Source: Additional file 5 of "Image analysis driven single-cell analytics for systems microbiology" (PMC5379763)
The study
The authors present BaSCA, an automated software pipeline that finds individual bacteria and colonies in time-lapse microscopy movies, tracks them and measures properties of each cell. They test it on movies and still images of several bacterial species.

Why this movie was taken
It displays the software's output for the "Multi-SalPhase" dataset, a phase-contrast optical microscopy movie of micro-colonies of Salmonella enterica serotype Typhimurium. No mutant or drug treatment is stated. This is not the raw image: each segmented cell is drawn as a filled shape on black. Colour is the computed cell length, not a fluorescent marker: blue is shorter, white about 1.40 µm, red longer (colour bar in µm, 0.00 to Inf, with some tick labels repeated). Single panel; axes are in image pixels (original 1360 x 1024); the µm-per-pixel scale is not given. The original has 101 frames taken 5 min apart (about 500 min); the file repeats frames, and no clock is printed.

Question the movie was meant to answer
How do the number, arrangement and measured length of the segmented cells vary across the field and over time?

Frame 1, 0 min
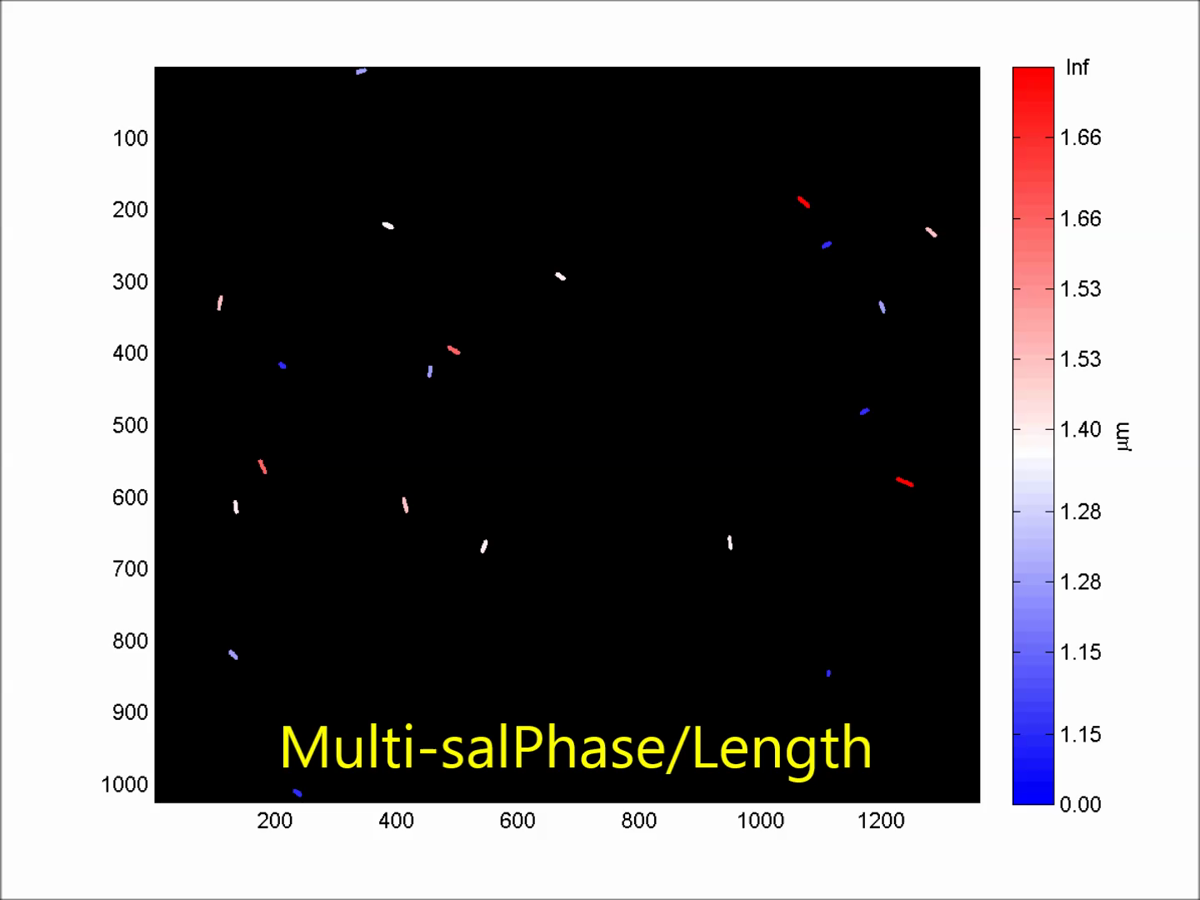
Salmonella Typhimurium is a rod-shaped bacterium that, in other work, lengthens by inserting new peptidoglycan along its side wall, guided by MreB, while its poles stay largely inert. When a rod has roughly doubled in length and segregated its chromosomes, an FtsZ ring at mid-cell directs septum building and splits it into two daughters. Because the daughters cannot easily disperse when held on a surface, each founder should build a clonal micro-colony. The experiment follows untreated growth by measuring each cell's length, so it can relate elongation and division to colony expansion and show whether founders keep pace with one another.

At present the population is at the founder stage: about 21 rods lie singly and far apart, none yet touching a sister, so each can seed its own colony and competition between neighbours is probably slight. The founders are not uniform, with measured lengths running from below 1.15 µm to above 1.66 µm. That spread probably reflects an unsynchronised inoculum, with some cells recently divided and others further through the cycle, although differences in physiological state could also contribute. The tiniest object may be a poorly segmented cell or debris, and rods cut by the field edge would be under-measured. One frame cannot show which founders are growing.

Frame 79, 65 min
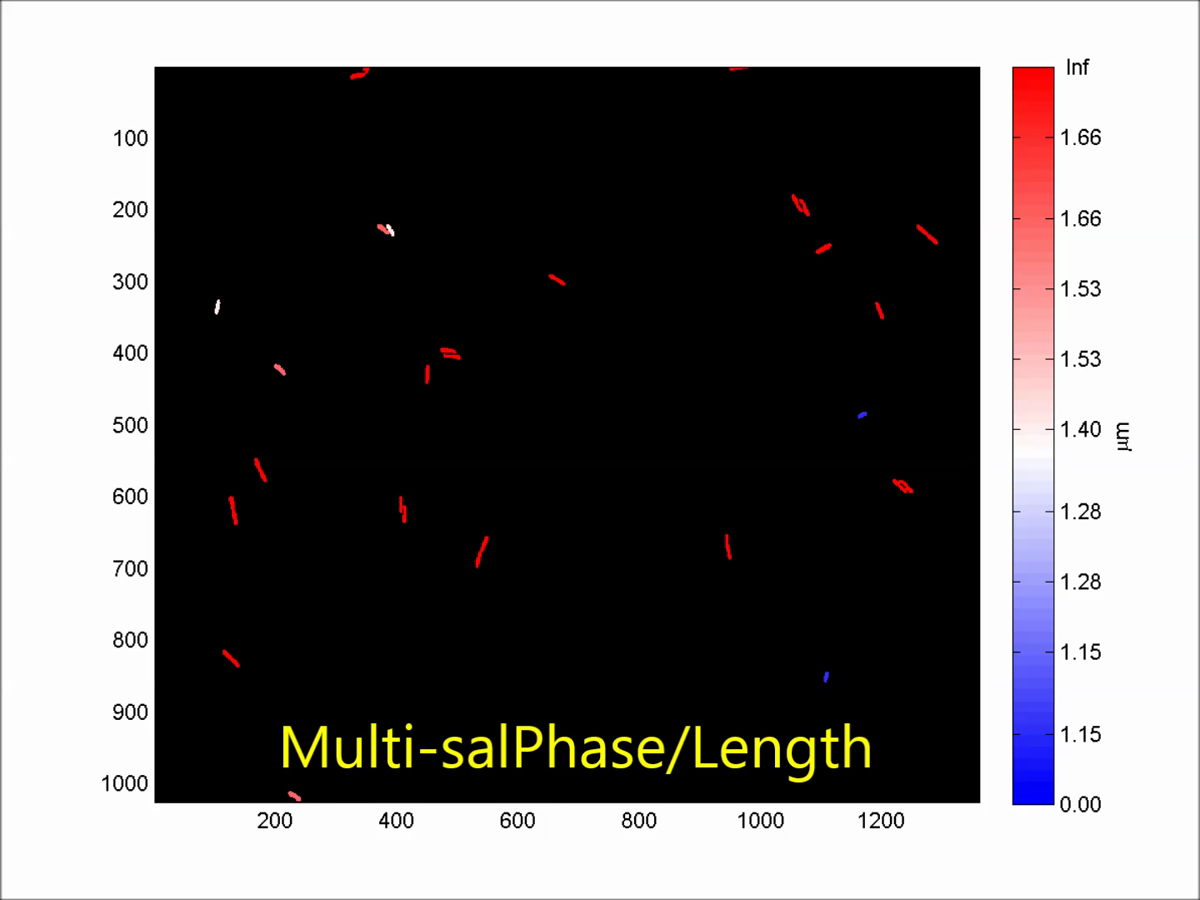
Most founders have resumed growth and the first have divided, so micro-colony formation has begun, though not in step. The total area covered by cells needed nearly 100 minutes to double at first, but now doubles in about 50, as expected when cells are leaving lag. Most rods now exceed 1.66 µm, and at least five have become touching pairs. Several founders were read as two cells, then as one, before splitting lastingly, as expected if segmentation flickers over a deepening septum. In several pairs the daughters have moved from end-to-end to partly side by side, probably because growing sisters that adhere to each other and to the surface buckle and slide.

Starting length only partly predicts timing: the two longest founders divided, but so did one near 1.40 µm, while another has grown to about 2.5 times its initial length and is only now pinching at mid-cell. Some daughters already exceed most founders' initial lengths, consistent with small, perhaps nutrient-limited cells resetting to a larger size; in other work, Salmonella moved to rich medium also enlarges transiently (PMC13018629).

Two rods show no net elongation and may be dormant or damaged. The tiniest object has lengthened by about 40%, at a pace close to several larger founders, so it is a small living cell and not debris.

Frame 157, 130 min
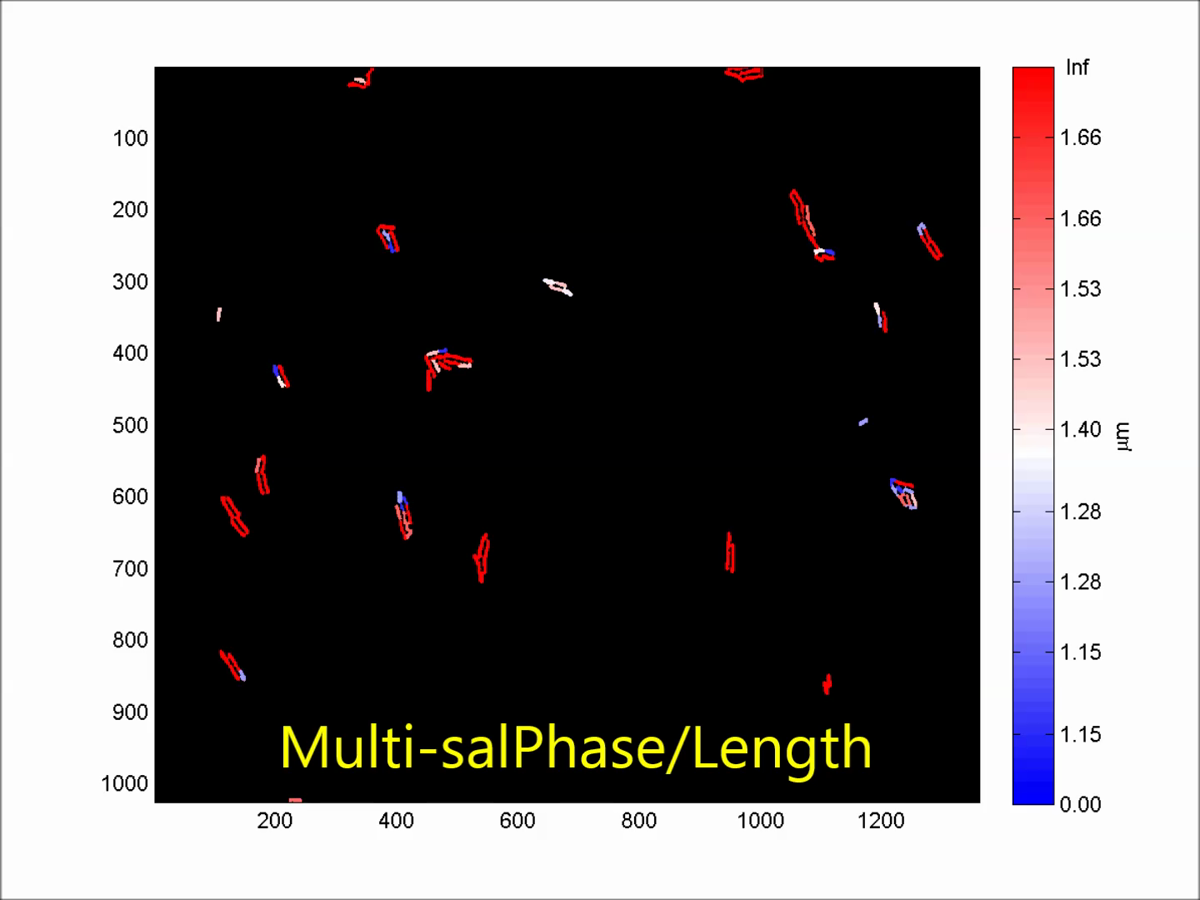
Most lineages are now in repeated growth and division, so the field has changed from single founders to small micro-colonies. The leading lineages, pairs at about 65 min, already had four cells by 80 to 100 min and now have about six to nine. Total cell-covered area has grown nearly threefold since 65 min, doubling every 42 minutes or so, which sets the average cycle. Later founders, including one that grew very long first, have only recently split. Sisters usually swing from end-to-end to half-overlapped within one or two 5-minute intervals, then slide until parallel. E. coli daughters on agar do the same, apparently because they grip the surface (PMC2818839).

One of the shortest rods, below 1.15 µm at 65 min, lengthened steadily and has divided. It had been elongating from the start at about the pace of its neighbours, so its lateness reflects small starting size more than an unusually long lag. Two others remain single, with no net elongation.

Two pairs of neighbouring lineages have now grown into contact, so those clusters are no longer clonal, contrary to my earlier expectation. Lengths vary more as newborns join elongating cells, but some very short segments appear and vanish between frames, so they are probably segmentation errors.

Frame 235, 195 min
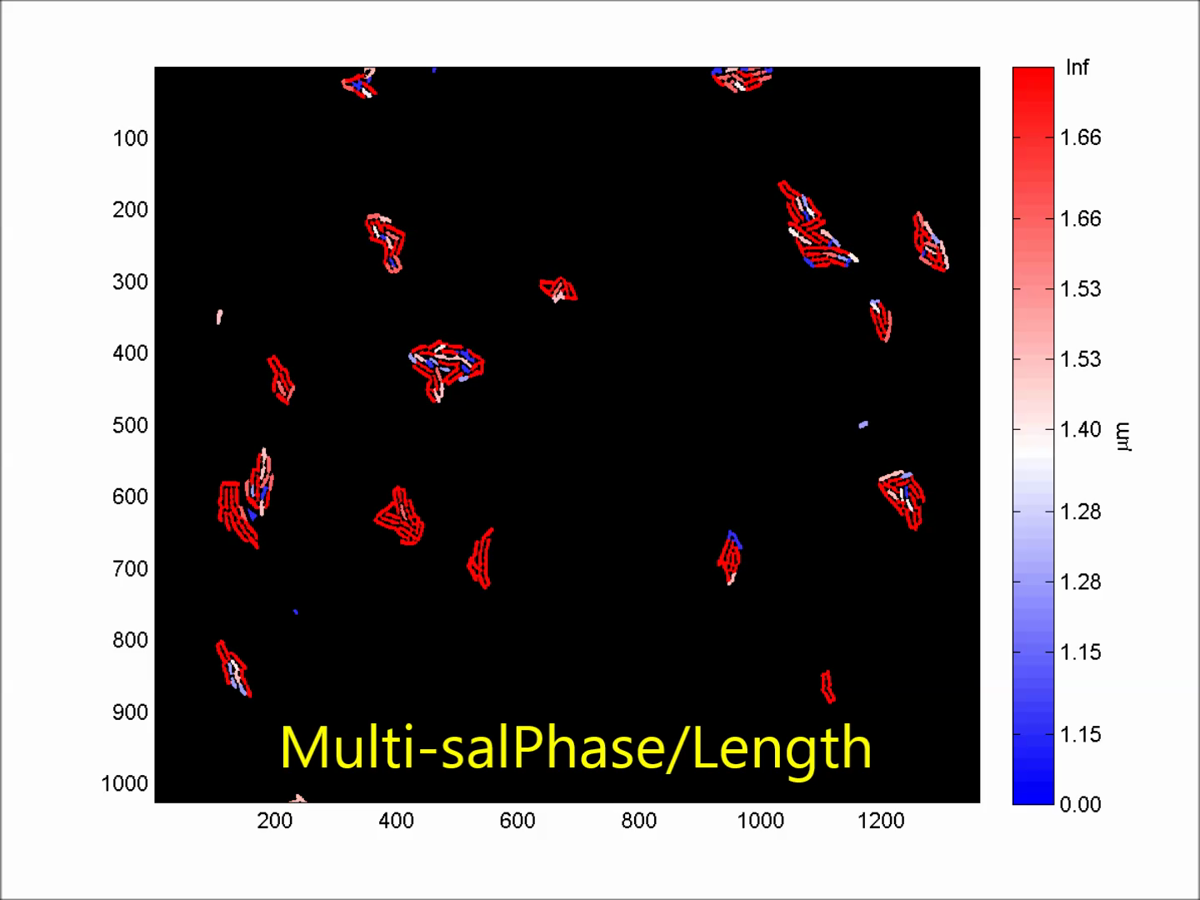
Most lineages are now in sustained growth, so the small clusters have become compact micro-colonies. Cell-covered area has again grown nearly threefold in 65 minutes, a doubling time of about 44 minutes, so growth is still close to exponential. The two largest clusters, each formed from two founders, now hold roughly 30 or more cells. Sisters still divide nearly together: in one colony many newborns measured under 1.40 µm, and about 10 minutes later nearly all its cells exceeded 1.66 µm. This probably reflects shared birth times, with birth length close to that threshold. The largest colonies instead mix short and long cells, as expected when small differences in cycle length accumulate.

Rods stack side by side but also lie at several angles, so colonies broaden as well as lengthen, probably because elongating cells push and rotate crowded neighbours. Two more colonies have nearly met.

A small start still shapes colony size: the lineage of the tiniest founder has only about four cells. Two single rods show no net growth, strengthening the case for dormancy or damage.

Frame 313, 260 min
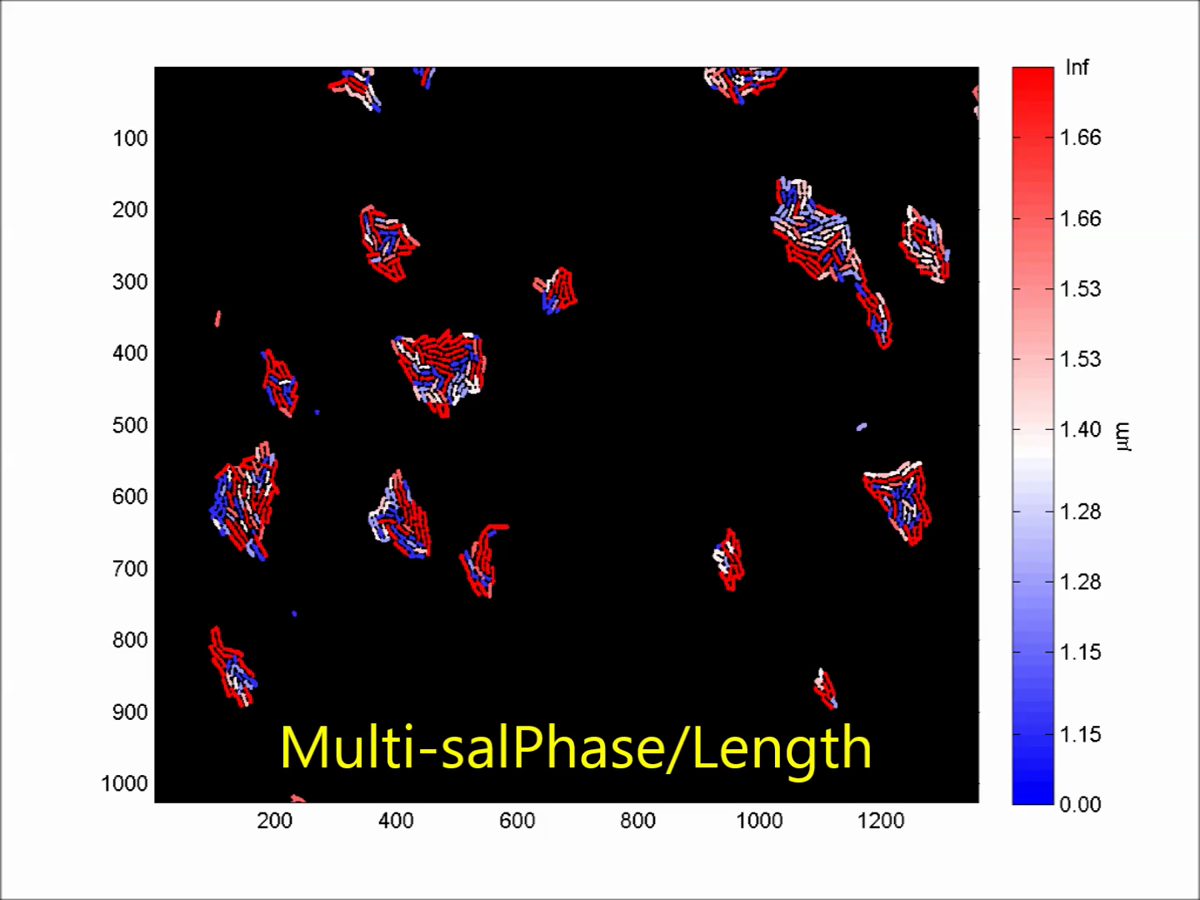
Growth did not stay exponential in this interval: elongation nearly stalled across the whole field from about 205 to 230 min, then resumed. Colonies of every size slowed together, and total covered area gained only about 12% in 25 minutes when nearly 50% was expected. Division did not stop. Several colonies gained cells within almost unchanged outlines, and short rods rose from under a tenth to more than a fifth of cell area. A field-wide brake on elongation is more likely than crowding, perhaps a change in temperature, nutrients or oxygen, but the movie does not report its cause. In models of E. coli, a nutrient downshift likewise favours division over growth (PMC10163005). During the stall, one small colony abruptly rearranged and lost nearly a fifth of its area, probably because outer cells detached or shifted. After 230 min, area doubled about every 55 minutes, slower than before.

One colony, uniformly above 1.66 µm at 195 min, was mostly short by about 220 min and partly re-elongated by 240 to 250 min. At 260 min new short cells lie along one flank, so close relatives still divide in patches.

Expansion has closed the gap between one pair of colonies, now a single mixed mass, and the largest cluster has met a smaller neighbour. A chain or long cell bends out from one colony's tip, perhaps buckled by growth. The lineage of the tiniest founder keeps dividing but remains small. Two single rods show no sustained elongation.

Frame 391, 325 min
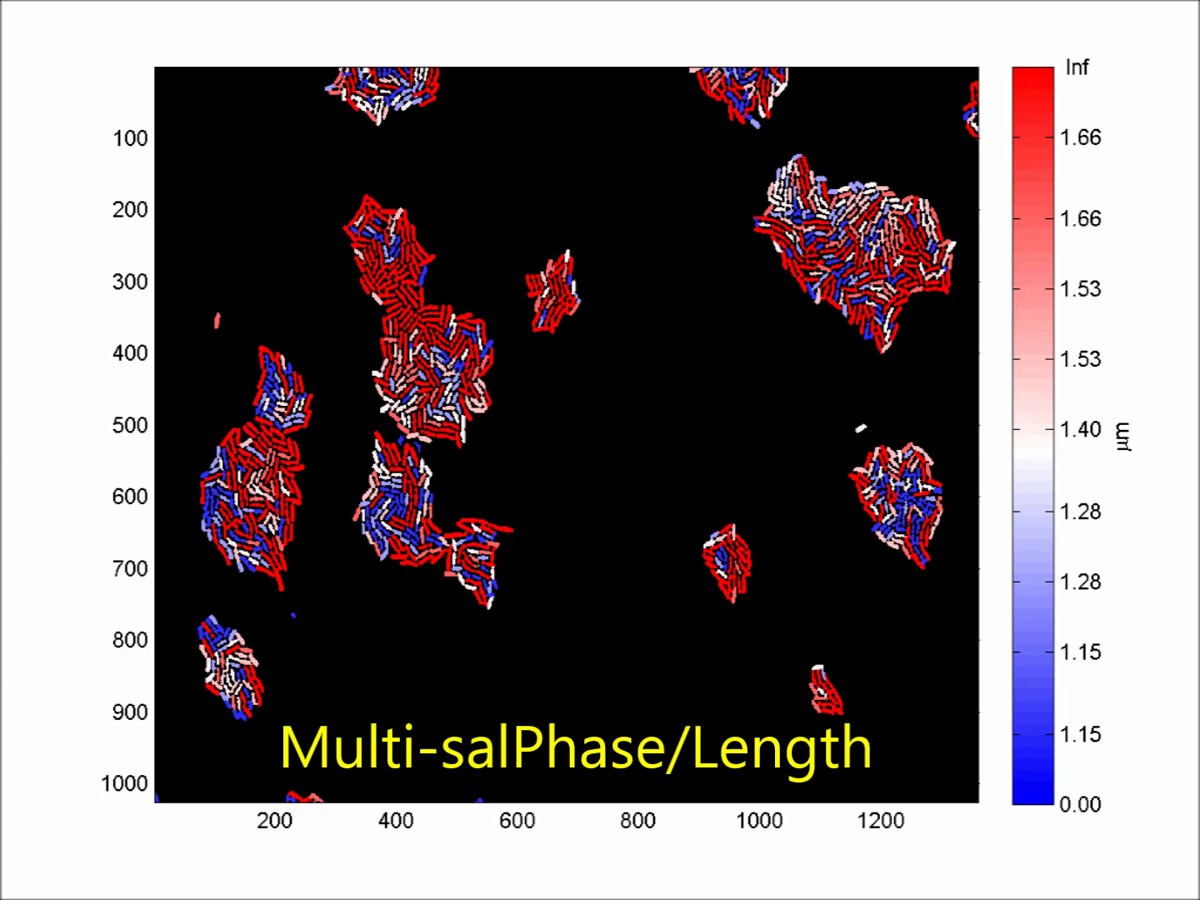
Growth continues but is gradually slowing, while expanding micro-colonies join into larger masses of mixed ancestry. Covered area doubled about every 50 to 55 minutes at first and takes about 65 by now. Small isolated colonies slowed as well, so crowding alone is unlikely to explain it and a shared limit such as nutrients or oxygen is possible. One small colony shows the cycle: most rods were short at about 230 min and again at 271 min, re-elongated until nearly all exceeded 1.66 µm at 314 min, then many divided again by 325 min. Its latest interval of about 54 minutes is longer than the 40 or so before it, when cells born during the stall were regrowing.

On the right, three once-separate clusters now form one broad mass, its notches filled by growing cells. Two central colonies have joined through a neck of mostly long rods, and several neighbours are touching or nearly so. Elongation pressure probably drives this contact, with no sign of active migration. The bent chain persists while sisters fill the space inside its curve.

Short cells in one colony's core were mostly longer about 10 minutes earlier, favouring recent division over starvation. The smallest lineage keeps growing; the two isolated rods show no clear sustained growth.

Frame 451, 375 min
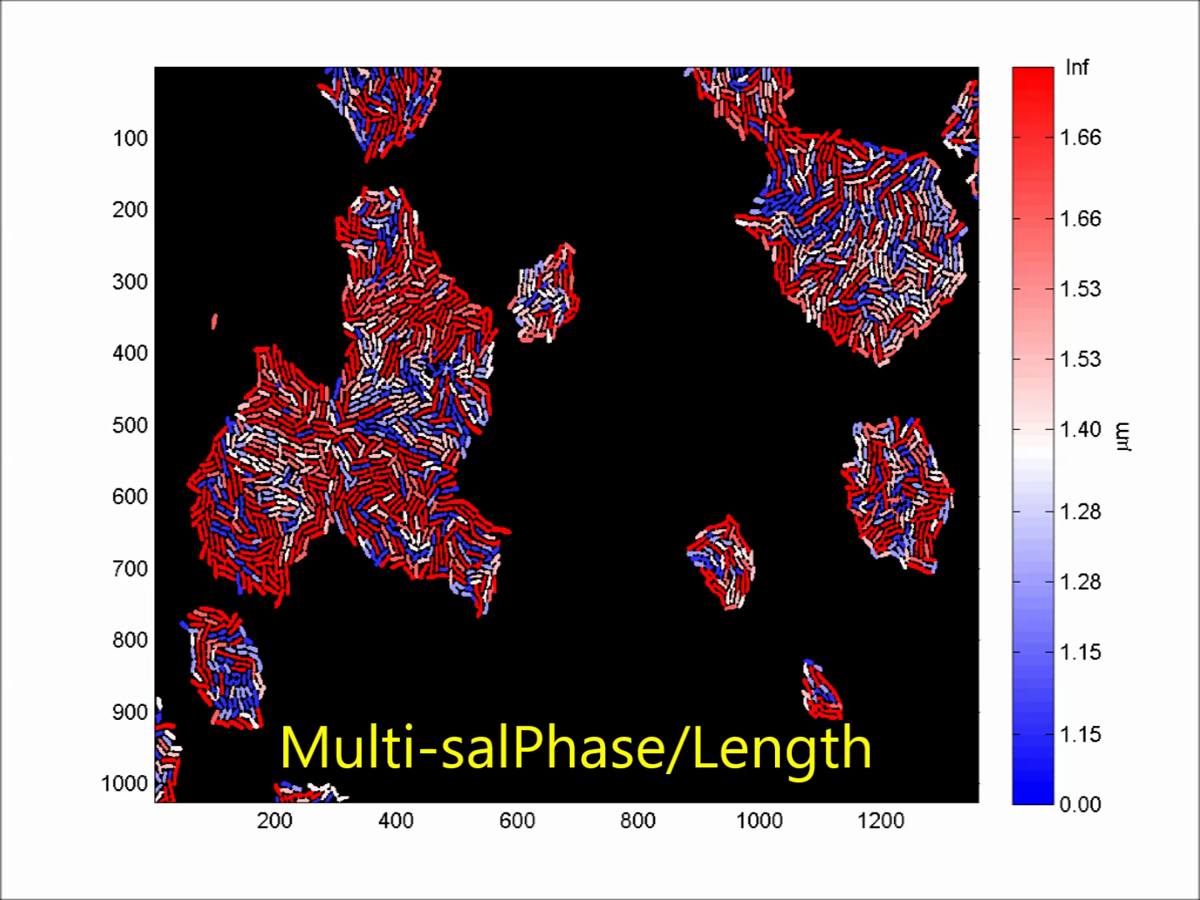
The bacteria are still growing and dividing, though more slowly, and expansion now merges whole colonies. Covered area has risen by about two thirds in 50 minutes, a doubling time near 70. The two left-hand colonies have fused with each other and, from about 367 min, with the central column, making one mass from about six clusters. The largest mass has also met the colony at the top edge. Rods pack almost without gaps in small aligned patches, probably because elongation presses neighbours into line, while patches of different ancestry keep different angles. A few dark, blurred spots have appeared inside the densest colonies, where cells probably begin to pile out of the single layer or degenerate.

Merging has not synchronised division. The colony with the clearest rhythm was newly divided around 325 to 333 min, lengthened steadily, and is now mostly above 1.66 µm, nearing its next division. The largest mass's upper left went from short to long and back to short in about 50 minutes. In the central column, the upper neck has divided and re-elongated while cells below remain short. This argues against outright starvation inside.

Cells at the lower-left edge are probably an off-field colony growing in. One isolated rod is almost unchanged. The other never divided; around 360 to 365 min the neighbouring colony's edge reached it and took it into its rim.

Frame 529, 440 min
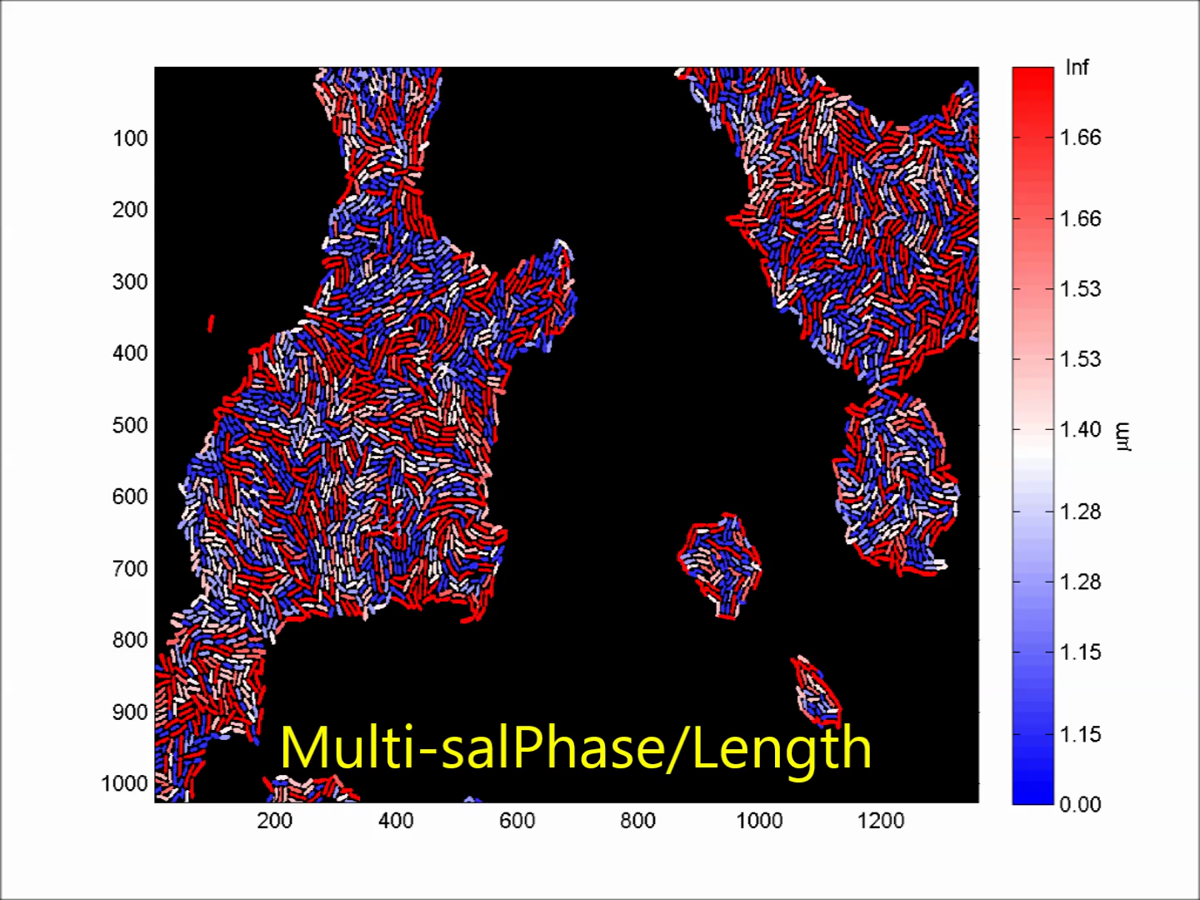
The population is still growing, but clearly well below its earlier pace. Covered area has risen by only about 40% in 65 minutes, and its doubling time lengthened from roughly 80 minutes to more than 200. Separate right-hand colonies, small and large, expanded by about 35 to 45%. Length swings are flattening as well: the colony below the largest mass stays a mixture of short and long rods without a clear return to mostly long ones. In the central column, the long cells above the middle divided from about 397 to 418 min and remain largely short. Short rods are now common almost everywhere, consistent with division outpacing elongation as nutrients or oxygen decline. Oversegmentation could contribute, because dark, blurred patches in the dense masses show cells that are probably stacked out of plane or degenerating.

Expansion still fuses lineages: between about 390 and 400 min the left mass joined a small right-hand neighbour, the top colony and the lower-left colonies. The largest mass absorbed the corner colony and touched the one below by 429 min. Notches have filled, probably by pushing. The isolated rod measures slightly longer, but has not divided.

